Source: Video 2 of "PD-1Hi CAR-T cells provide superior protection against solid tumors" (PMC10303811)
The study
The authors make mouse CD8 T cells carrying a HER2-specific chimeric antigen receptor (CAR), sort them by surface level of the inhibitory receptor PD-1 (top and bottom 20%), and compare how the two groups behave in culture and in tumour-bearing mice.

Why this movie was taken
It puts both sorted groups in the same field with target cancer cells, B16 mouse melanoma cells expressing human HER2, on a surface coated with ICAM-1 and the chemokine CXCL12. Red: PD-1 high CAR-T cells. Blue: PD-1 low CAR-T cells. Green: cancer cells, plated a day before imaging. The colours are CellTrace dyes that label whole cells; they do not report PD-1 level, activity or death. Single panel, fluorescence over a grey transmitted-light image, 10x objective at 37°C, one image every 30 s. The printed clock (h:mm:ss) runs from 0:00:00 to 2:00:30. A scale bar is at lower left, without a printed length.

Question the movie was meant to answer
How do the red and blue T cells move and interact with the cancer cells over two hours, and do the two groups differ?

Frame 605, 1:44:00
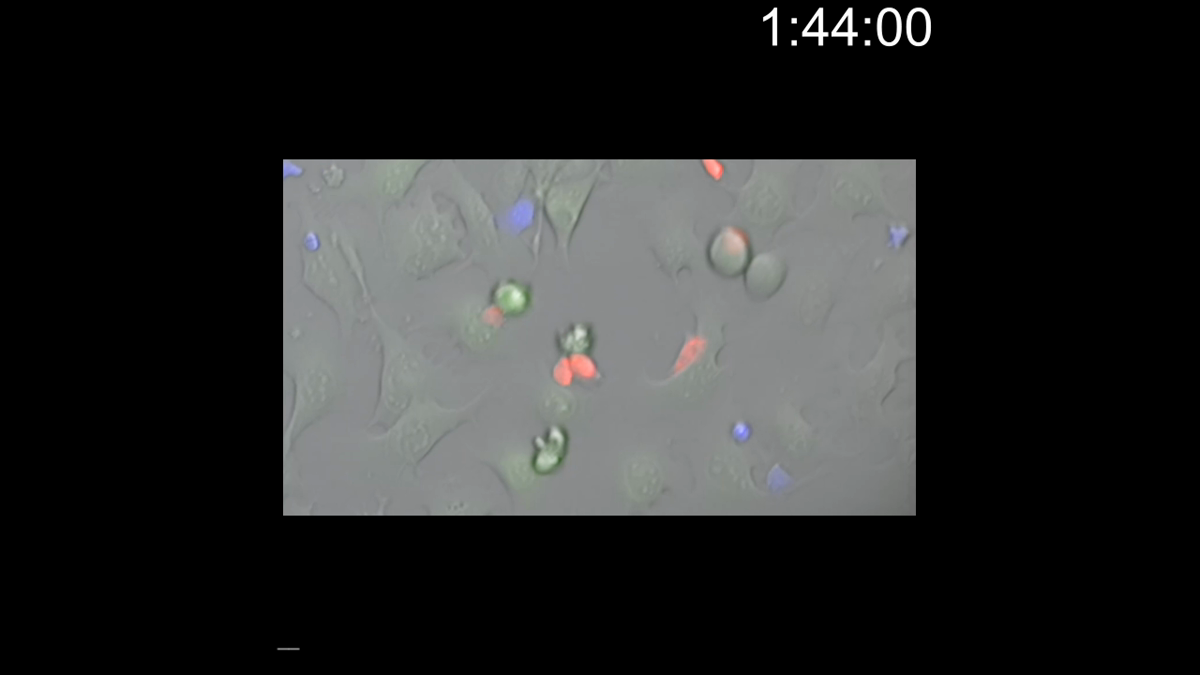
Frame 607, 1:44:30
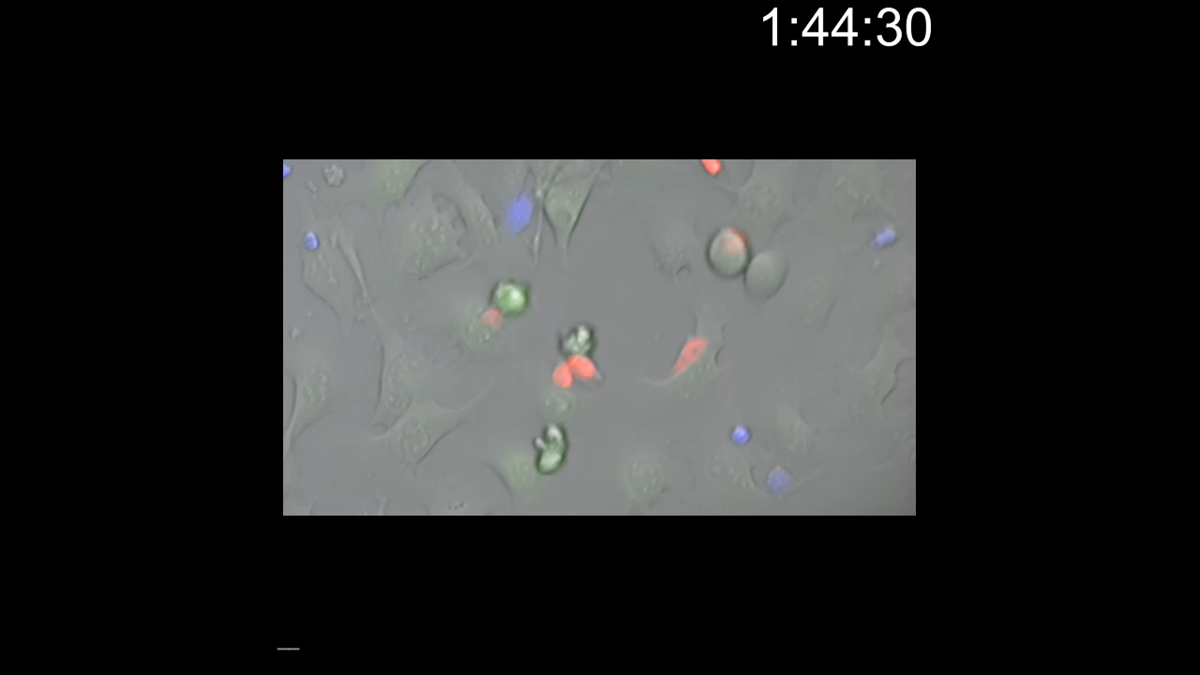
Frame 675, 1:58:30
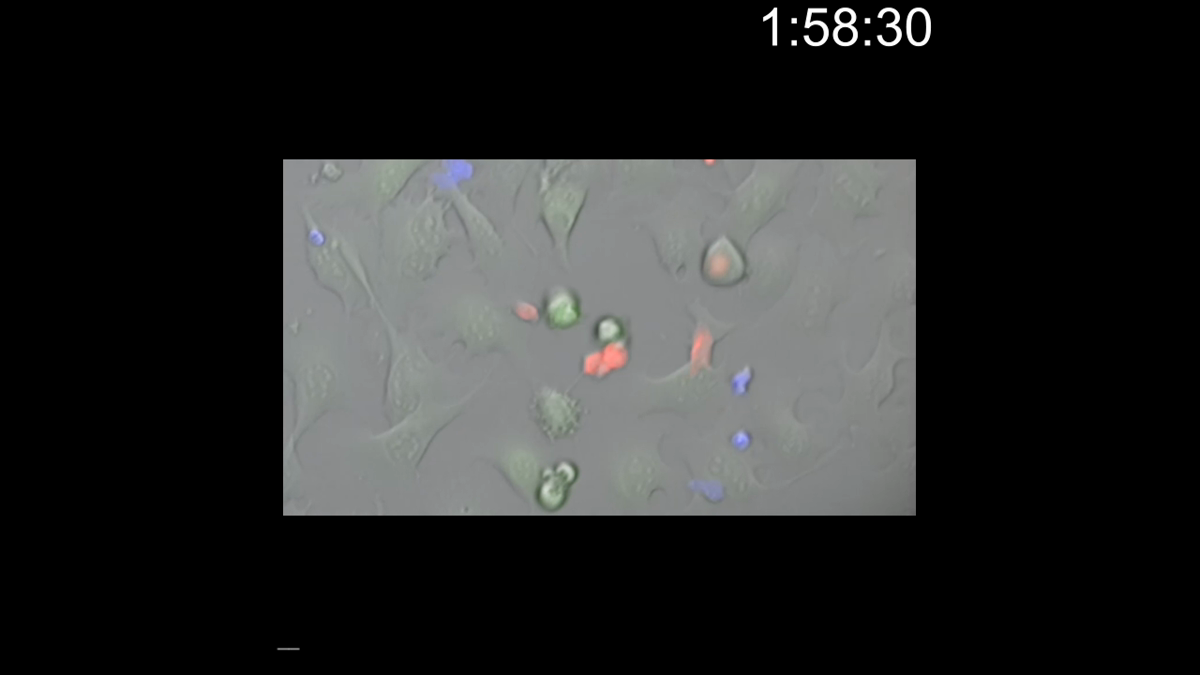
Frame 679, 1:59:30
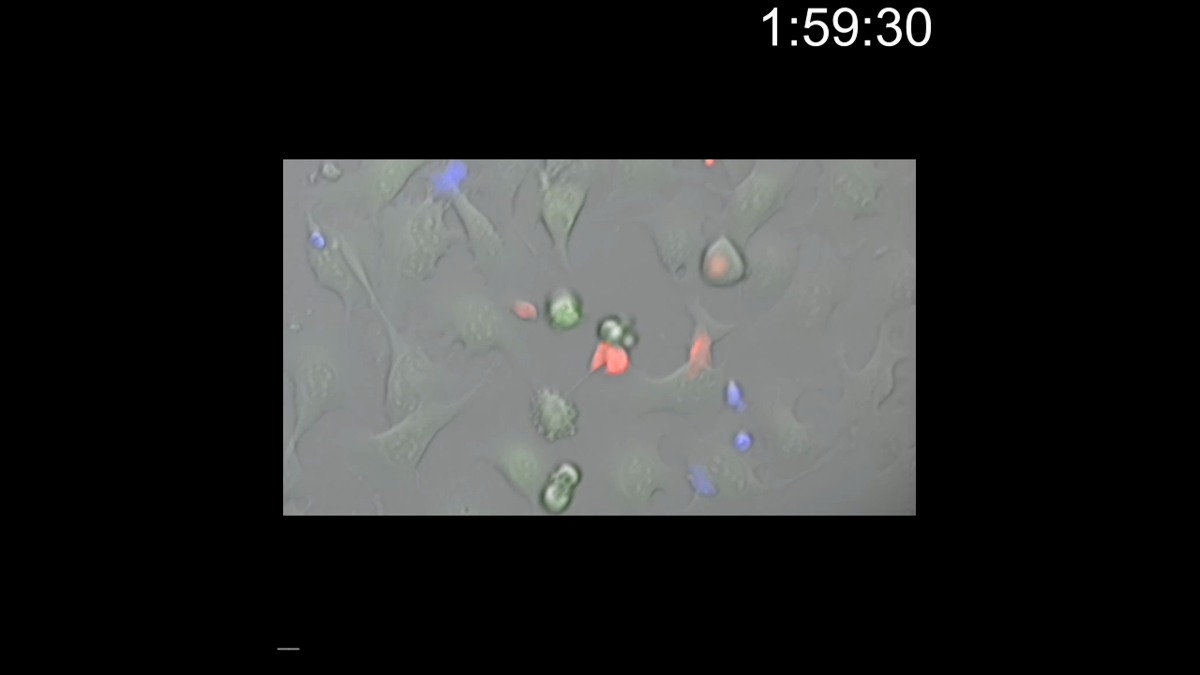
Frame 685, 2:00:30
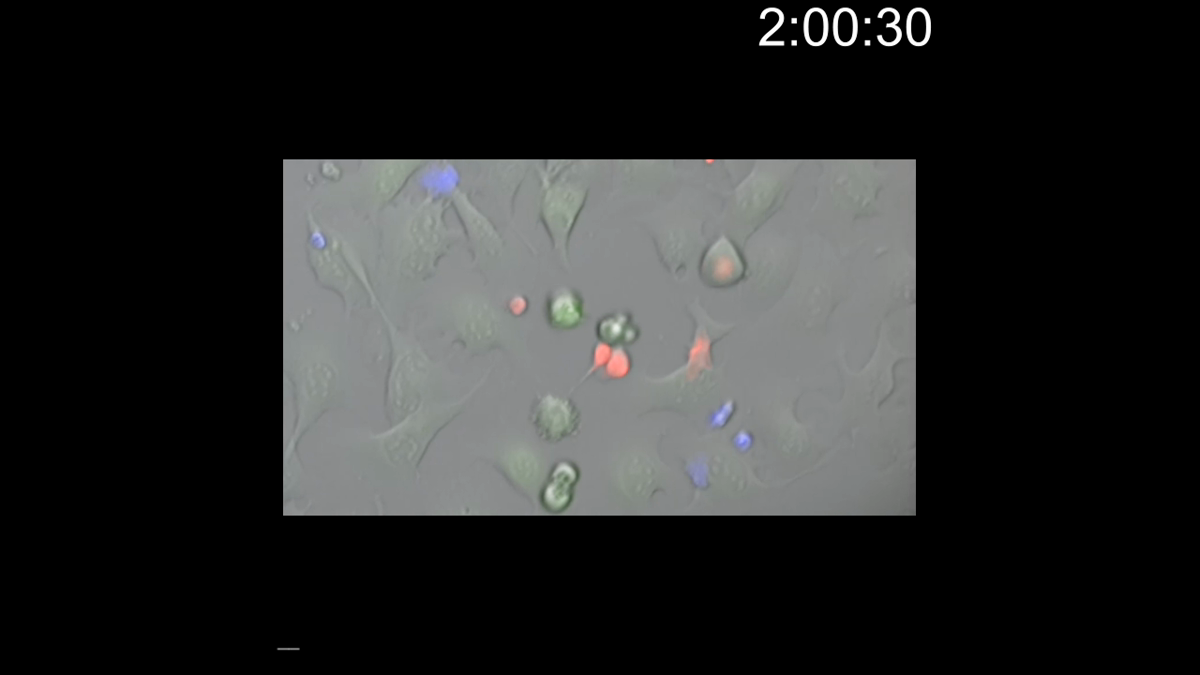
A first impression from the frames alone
A PD-1 high cell may end up inside one daughter melanoma cell. The PD-1 high dye changes from a cap on the edge of the daughter to a blurred disc near its centre by about 1:46:30, and stays central to 2:00:30 while the daughter changes from oval to pointed. A T cell on top would be expected to slide or reach an edge, as the dim PD-1 high cell does on its sphere. The dye is dimmer and softer than that of neighbouring T cells, which fits depth or coverage. Tumour cells enclosing living lymphocytes is known from other work, including melanoma. Whether this T cell is inside, above or beneath is a guess in widefield at 10x. Internalisation would be a way for a target to survive and remove its attacker.

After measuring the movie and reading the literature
Killer T cell slips across a tumour cell
One red-dyed CAR-T cell moved wholly within the outline of a freshly divided melanoma cell for the last 14 minutes, but three other T cells that did this briefly all came out again, and a flat movie cannot show whether this one was over, under or inside.

Where the T cell sits in depth cannot be tested with this widefield movie, so internalisation is neither shown nor excluded. This is one T cell on one daughter.

A PD-1 high CAR-T cell (red) settles on the margin of a spread melanoma cell at about 0:34 and stays attached while the target rounds, blebs and divides at about 1:20-1:30. It remains with one daughter. Its dye then moves from the daughter's edge to within its outline: the inside fraction rises from 0.52 at 1:43 to 1.0 by about 1:46:30 and stays there to the end at 2:00:30. Drift does not explain it.

The disc does not stay central, however. Relative to its host it travels from upper right, through the middle at about 1:50, to the lower part, coming within 0-2 pixels of the outline, with one 6.5-pixel step near the end. That suits a crawling cell, although a cell can also move inside a host.

The movie has its own controls. Three other labelled T cells lay within a rounded target's outline, and 3 of 3 came out: a blue cell on this very target, a dim red cell on the bright green sphere, and a red cell that looked like a round disc within another target at frame 493 and was clear by about 501. The cell in question had itself overlapped the target and then projected clear of it before overlapping again. Lying within the outline is therefore not evidence of enclosure.

Some measurements go against a simple crossing. This cell stayed wholly within for at least 14 minutes and was not seen to leave; the others did so for about a minute. It is rounder than two of the three while they crossed, softer-edged than the dim red one, and its summed dye falls by about 45% on entry. But it was already round and soft as an edge cap, its dimming began an hour earlier, and its dye brightens again while inside the outline. No vacuole or hole in the host's green dye is resolved, a weak test here.

I infer that the cell is over or beneath the daughter (about 72%), fully inside (15%) or partly sunk in (12%). That a target survives by removing its attacker is not shown; the daughter's slow re-spreading beside its flattened sister may only mean a T cell is in the way.

The parts of the paper I read and Figure 3 do not report the event. Uptake of lymphocytes by B16F10 is published (PMC3610684). Confocal z-stacks or longer imaging would settle it.

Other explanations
1. Complete internalisation (emperipolesis or cannibalism), about 15%. For: smooth loss of the outside crescent over about 3 min, at least 14 min wholly within, round soft disc, dye drop of about 45% on entry, B16F10 can take in immune cells (PMC3610684). Against: steady travel and a 6.5 px step, dye recovery, no vacuole, no green hole, 3 of 3 look-alikes exited. Movement inside a host is possible, so not excluded.
2. Partial invagination into the host surface, about 12%. For: soft cap for over an hour. Against: nothing specific resolved.
3. Dye transfer or debris, about 1%. Against: compact disc of T-cell size, continuous with the cap (half-maximum area 293-351 px against 212-361 px before), no spread through the host.
4. Stage drift or splice: rejected as the cause of displacement; defocus may produce the softness.

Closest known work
Nearest: PMC3610684 (opened, passages): B16F10 incubated 4 h with human T, NK and B cell lines forms cell-in-cell structures; immune cells in dividing hosts disturb cytokinesis. Same: melanoma line, lymphocyte-in-tumour idea. Differs: fixed cytospins, xenogeneic, no CAR; here division completes and enclosure is unproven. Left as new, if enclosure were proven: a CAR-T cell entering a daughter just after division, live.
PMC3824662 (opened, passages): killer cells enter tumour cells in a vacuole and mostly die by their own granzyme B. Differs: NK92 into MCF7, confocal.
PMC5505699 (opened, passages): mitosis drives entosis, but the dividing cell is the one that enters.
PMC9489212 (opened, passages): melanoma under T cell attack forms tumour-in-tumour structures, not T cell uptake.
PMC10453162 (opened, passages): melanoma engulfs dead melanoma cells; criteria are a crescent host nucleus and a round inner cell. Only roundness is seen here. It cites Lugini 2006 on live lymphocytes (not opened).
PMC5810271 (not opened, abstract only): T cells crawl beneath endothelial cells.

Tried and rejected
Dimness as a sign of depth: not specific; it dimmed earlier as an edge cap and brightened again within the outline, though it did drop on entry. Edge softness: overlaps other red cells and its own past, but is softer than one of the crossing cells. Green-dye hole: none, weak test. Roundness: differs from two crossing cells but not from its own past. Drift or splice: rejected; frame 677 is a dimmed transition frame. The automatic outline at 285-315 missed the target's tip, so early overlap was judged by eye; the blue shape fit at 439-443 may include low-signal fringe.

